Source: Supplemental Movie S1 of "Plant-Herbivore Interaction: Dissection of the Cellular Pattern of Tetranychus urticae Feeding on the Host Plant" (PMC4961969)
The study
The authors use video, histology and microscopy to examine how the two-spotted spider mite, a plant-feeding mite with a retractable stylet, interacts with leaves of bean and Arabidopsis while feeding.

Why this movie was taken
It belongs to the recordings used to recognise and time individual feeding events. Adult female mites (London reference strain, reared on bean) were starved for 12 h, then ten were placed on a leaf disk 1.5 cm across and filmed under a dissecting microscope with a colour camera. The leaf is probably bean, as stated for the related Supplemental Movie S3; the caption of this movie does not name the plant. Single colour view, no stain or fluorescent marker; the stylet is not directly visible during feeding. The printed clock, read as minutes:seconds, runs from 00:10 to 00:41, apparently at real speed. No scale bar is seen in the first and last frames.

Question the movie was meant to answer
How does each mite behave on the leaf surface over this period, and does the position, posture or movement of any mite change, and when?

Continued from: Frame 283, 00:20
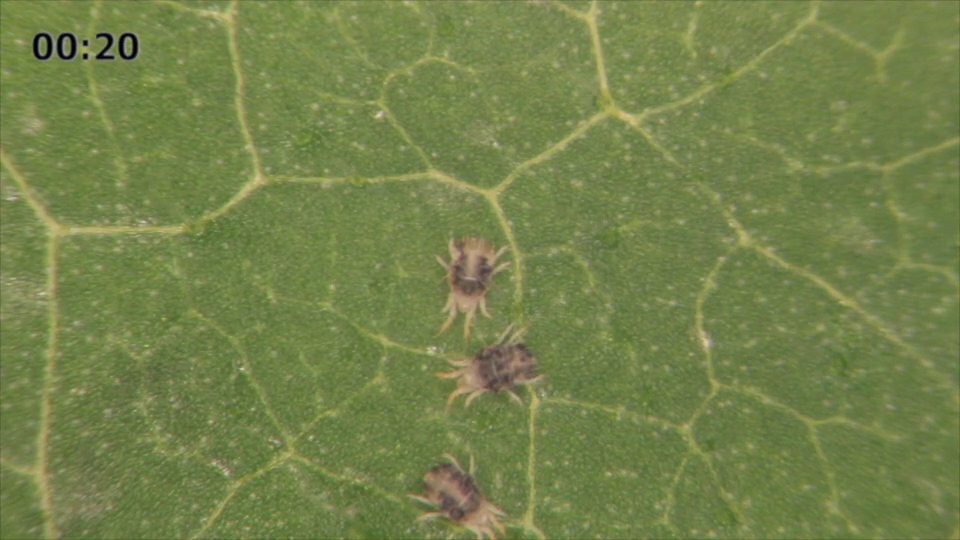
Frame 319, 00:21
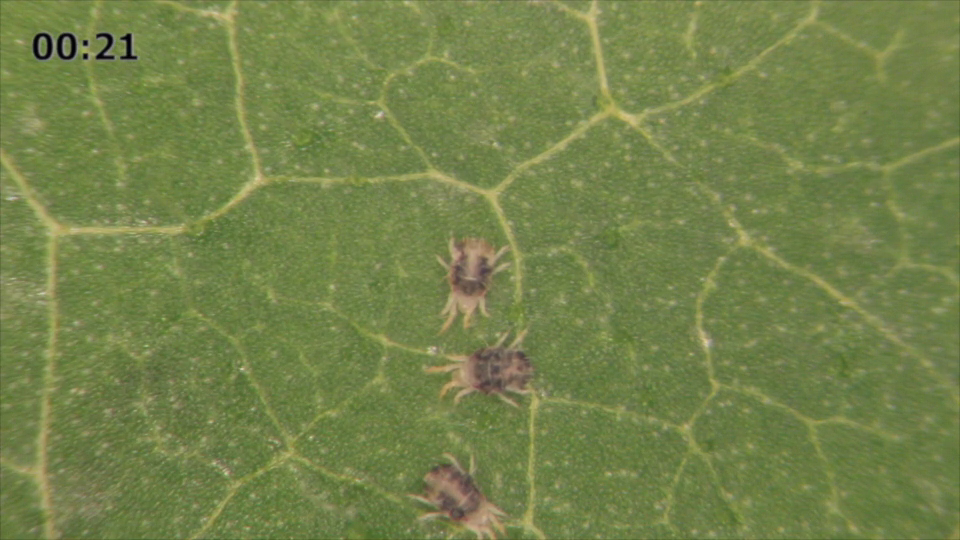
The searching mite has nearly stopped advancing and makes another steering turn, so it is still choosing a course or probing site. Its rear swings away from the neighbour, bringing its long axis nearly parallel to the side vein, while its body centre advances only slightly. The rear legs on the neighbour's side keep roughly the same footholds, so they probably brace the pivot. The forelegs follow the new heading, and late in the interval the one nearest the side vein reaches well ahead, probably testing the surface or seeking grip. The mouthpart region shifts by only about a tenth of the body length, so a brief shallow probe is possible, but the repeated re-aiming argues against settled feeding.

The neighbour draws back the foreleg it had extended, partway through this turn, without moving its body. This makes a brief sensory reach or reaction to nearby movement more plausible than a lasting change of foothold, though contact is not resolved. It could still be feeding or resting; the distant mite stays settled.

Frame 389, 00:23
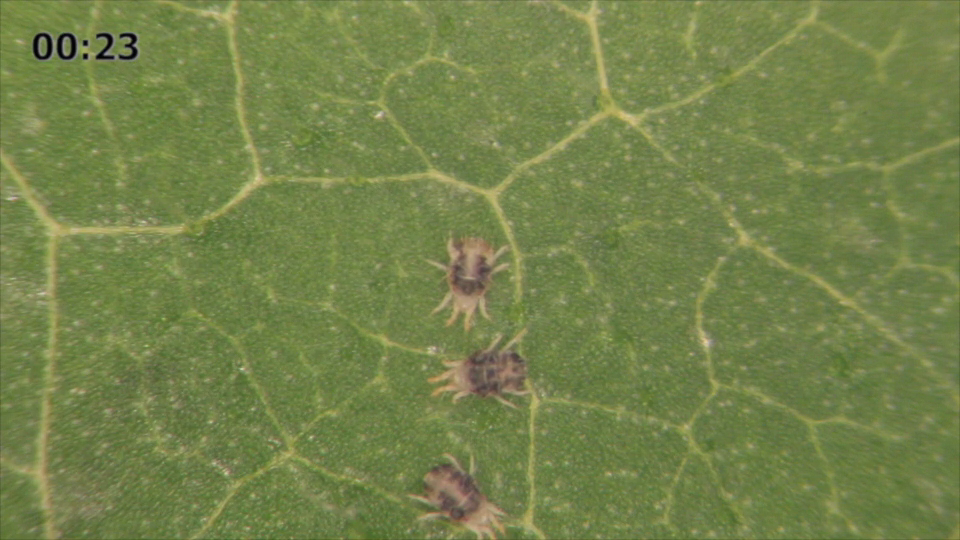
The neighbour has now become the more active of the close pair. It is probably sensing the other mite or its own footing with repeated leg movements, while its body stays almost fixed. Its foreleg nearer the vein reaches toward the searching mite, shortens again within about half a second, reaches out a second time between 00:22 and 00:23, and is largely drawn back by 00:23. The opposite foreleg is drawn in and two other legs on its far side spread wider, with a body shift of only a small fraction of its width. This extends the single brief reach of earlier notes into a repeated one, which fits touch or chemical sampling, though a bracing adjustment is possible and contact is not resolved. Its nearly steady body still allows an inserted stylet, but feeding is not shown.

The searching mite has stopped turning and only creeps forward, by less than a tenth of its body length over about two seconds. It draws back and re-places its forelegs near the side vein, while a hind leg stretches out behind. With its mouthparts moving so little, a shallow probe is more possible than during walking, but the restless forelegs still fit surface sampling. The distant mite stays settled.

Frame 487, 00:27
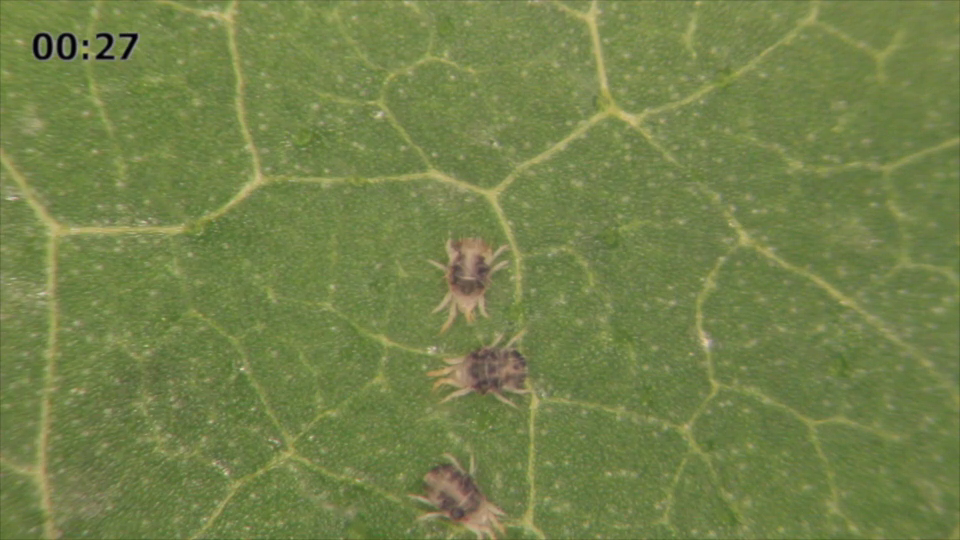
The searching mite has now almost stopped, and this is its longest pause so far, so it may be shifting from searching to probing. Early in the interval it makes a last small steering adjustment and re-places its forelegs in front of its mouthparts. After about 00:25 its body and mouthpart region stay nearly fixed over spread legs. A stylet could be inserted during such a hold, and the earlier pauses were too short or too restless to suggest it strongly. Two seconds of stillness could equally be rest or quiet surface sampling.

The neighbour swaps forelegs near 00:24: it draws back the one nearer the vein and reaches out the opposite one, which then stays extended. With its body still in place, this fits re-bracing or sampling on a new side, and weakens the idea that it keeps reaching with one particular leg. Neither mite retreats despite their closeness, and the distant mite stays settled.

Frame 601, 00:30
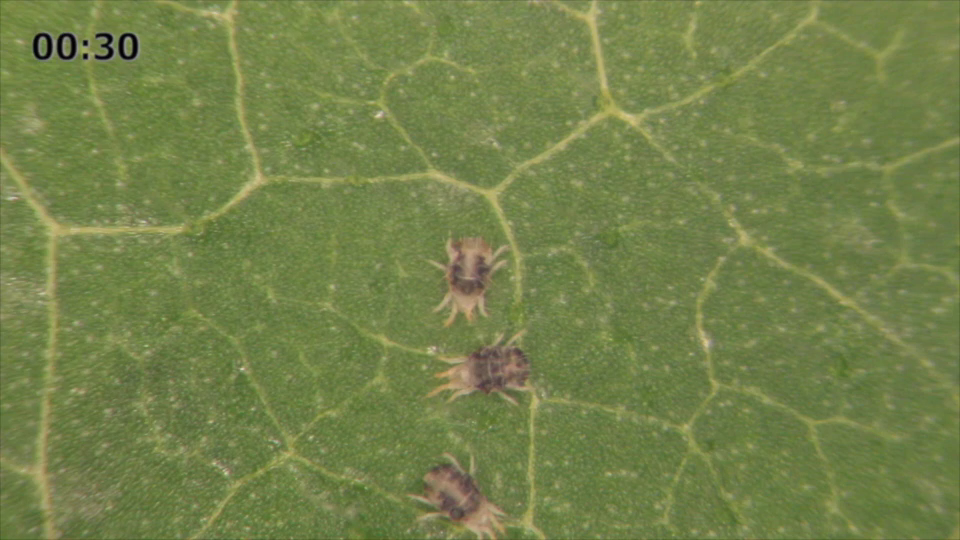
The searching mite is still holding the pause that began around 00:25, which strengthens the case that it has moved from searching to probing or early feeding. The hold is not perfectly continuous. Between 00:27 and about 00:28 its body eases backward by roughly a twentieth of its length, while the forelegs straighten and reach slightly farther ahead. This is probably a change of lean over gripping feet, perhaps bringing the mouthparts to a better angle against the leaf. After that its body and legs stay almost fixed until 00:30. A stylet could have been inserted before or after this shift, but quiet rest would look the same.

The neighbour has also quieted. It keeps its body in place and draws its outstretched foreleg back only slightly, so the repeated reaching has largely stopped now that the nearby mite is still. This fits a response to the other mite's movement, although the timing may be coincidence. The distant mite stays settled.

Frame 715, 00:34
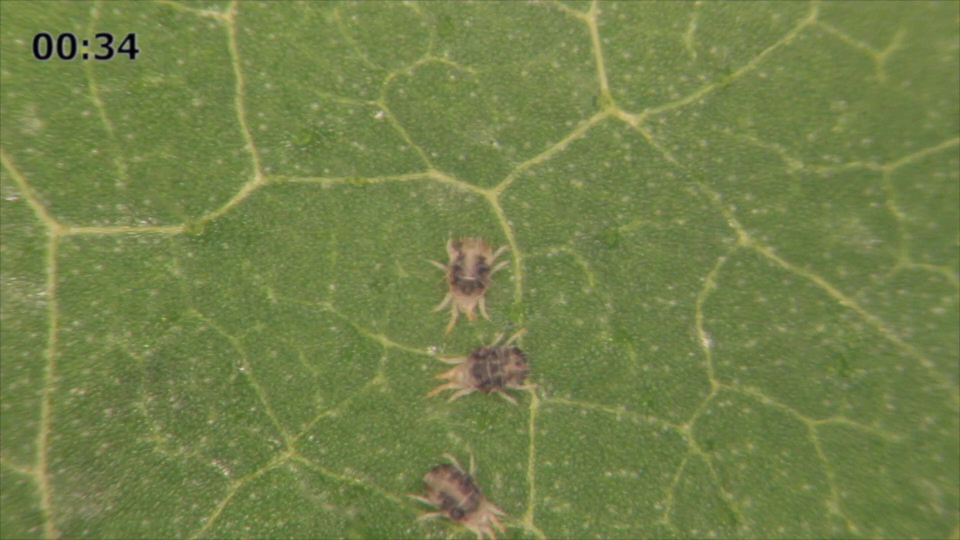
The searching mite continues the hold that began around 00:25, so early feeding is now more plausible than another brief stop to sample the leaf. Its mouthpart region and forelegs stay almost fixed throughout. Soon after 00:30 one hind leg stretches out behind it onto the lower vein junction and remains there, probably as a brace. The mite can make such a change without moving an inserted stylet. In known work, spider mites hold feeding postures for minutes, so these few seconds still cannot rule out rest.

The neighbour stays quiet until about 00:33. It then reaches the foreleg farther from the vein toward the side vein and the other mite, and keeps it extended with its body still. The searching mite had not visibly moved first, which weakens the last note's suggestion that this reaching depends on the other mite's movement. Intermittent sampling or re-gripping now fits at least as well. The distant mite stays settled.

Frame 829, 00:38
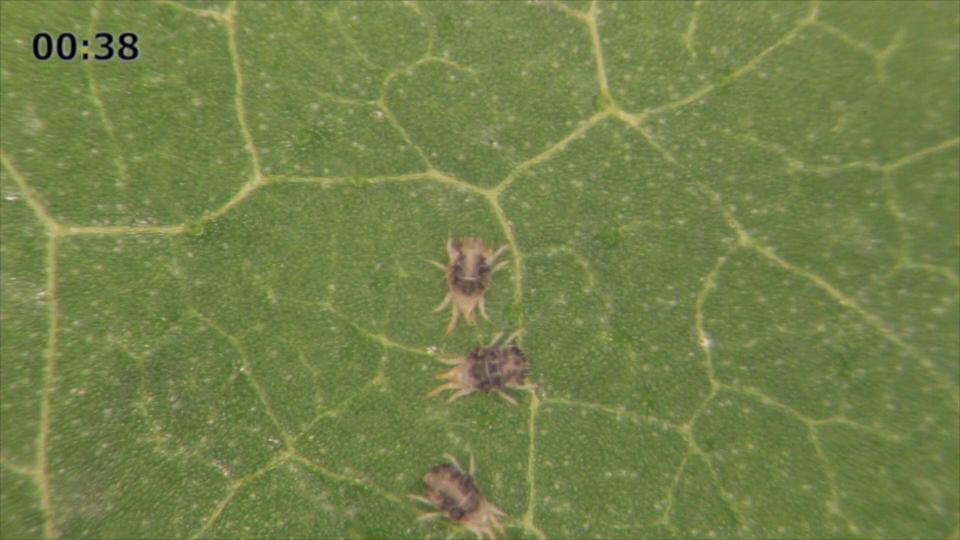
All three mites now stay settled. The searching mite's hold has lasted about 13 seconds since 00:25, long enough to make early feeding more plausible than another stop in its search. Its mouthpart region, body axis and braced hind leg keep their places from 00:34 to 00:38, and no foreleg takes a clear new step. An inserted stylet would require this kind of stability, but quiet rest requires no more, and no change in gut contents or leaf tissue is resolved that could separate the two.

The neighbour keeps the foreleg it reached out near 00:33 extended throughout, with its body still. A lasting foothold now fits better than the repeated sampling favoured in the last note, although a leg held still could also go on sensing the leaf or the nearby mite. The close pair tolerate each other's presence without visible retreat, and the distant mite still shows no sign of searching.

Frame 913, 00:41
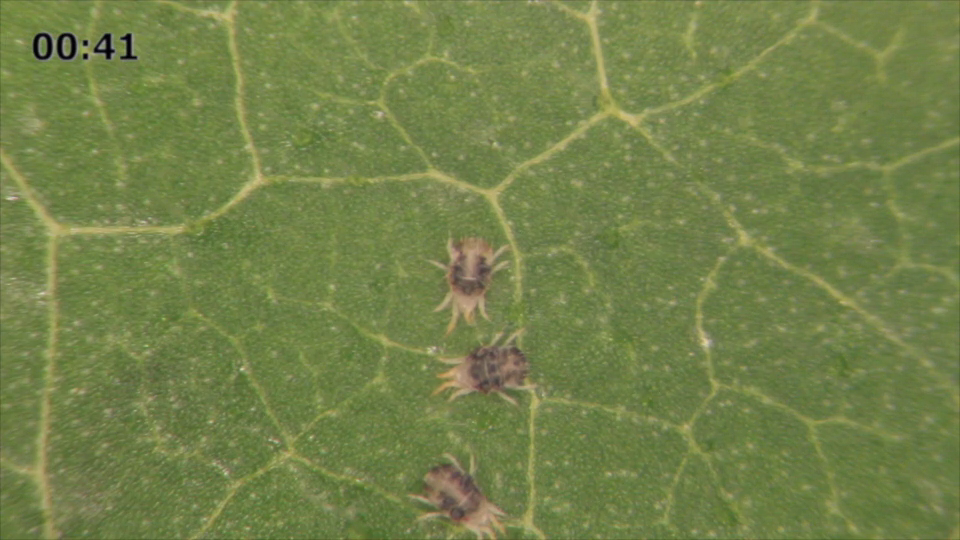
All three mites remain settled to the end of the recording, so the searching mite's hold now lasts about 16 seconds, and early feeding stays the more plausible reading. Its only clear change is that, by 00:41, the foreleg farther from its neighbour is drawn back slightly. Its mouthpart region, body axis and the hind leg braced on the lower vein junction keep their places. Small foreleg adjustments like this need not disturb an inserted stylet, and could be re-gripping or brief sampling. They correct any impression from the last note that the hold was completely motionless.

The neighbour keeps its outstretched foreleg where it was, which further supports a lasting foothold, and the distant mite does not shift.

Over the whole recording, one mite turned, walked and stopped near 00:25, while the others moved only their legs or held still. Known feeding bouts last minutes, so a hold this short cannot exclude rest.

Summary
Spider mites are known to feed by passing a stylet between epidermal cells or through a stomatal pore and emptying single mesophyll cells (PMC5855836, PMC11288753), so feeding requires a steady body and mouthparts, whereas searching involves walking and sampling with the legs. In this movie one of three females moved from search to a sustained hold. From 00:10 she faced her neighbour's flank and around 00:12 stretched a foreleg to it or almost to it. Near 00:13 she turned away, and from about 00:14 she walked obliquely over the minor vein in staggered steps, at roughly a third of a body length per second. She paused and re-aimed around 00:16–00:18 and crossed below her neighbour's forelegs by 00:19. She nearly stopped advancing at 00:20, made another steering turn and crept slightly forward, and was settled by about 00:25 in the tissue below the side vein. Apart from a slight backward lean at 00:27–00:28 and small leg adjustments, she held there until 00:41, probably probing or starting to feed. The neighbour kept her body almost in place and moved only her legs, slightly from 00:16, mainly from 00:19 to 00:24, and again near 00:33. The distant female stayed settled throughout.

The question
The movie answers the behavioural question clearly, but whether the mites feed only partly. The searching female changes position, posture and heading between about 00:13 and 00:25, as the frames at 00:10, 00:15, 00:18 and 00:23 show; comparing 00:23 with 00:41 shows her settled. The neighbour keeps her position and body axis but re-places her legs, seen in her changed foreleg stance between 00:18, 00:23 and 00:41. The distant mite shows no clear change. On its own, a hold of about 16 seconds fits early feeding but also rest, because no stylet, gut filling or leaf damage is resolved. The paper's other recordings make feeding the stronger reading. Movie S3, captioned as feeding on bean leaf, covers the same mites and leaf: she stays within about a tenth of a body length of this site until about 05:28 and then leaves. Movie S2, captioned as the end of a feeding event, shows the same site from 05:18. Her stop here is therefore probably the start of a feeding event of about five minutes. The other two females hold their places for the full twelve minutes of S3.

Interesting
First, the searching female reaches to her neighbour's flank, then goes around her and ends facing roughly as she began, with the neighbour never displaced. She may have made a detour after detecting the other mite, or met her final heading by chance. The path is certain; its cause is not. Tracking many mites with and without a stationary neighbour or dummy would test this.

Second, the neighbour moves her forelegs over a nearly fixed body as the other mite passes. This could be sensing while her stylet stays anchored. I have low to moderate confidence: she ignored the foreleg at her flank around 00:12, and the reach near 00:33 followed no visible movement. Side-view filming, with inert objects passed nearby, could separate sensing from re-bracing.

Third, the searching female leans back by about a twentieth of her length at 00:27–00:28, then holds still. This might position her mouthparts for stylet insertion; I have low confidence. Synchronised side-view or electrical feeding recordings, followed by histology of the site, would test it.

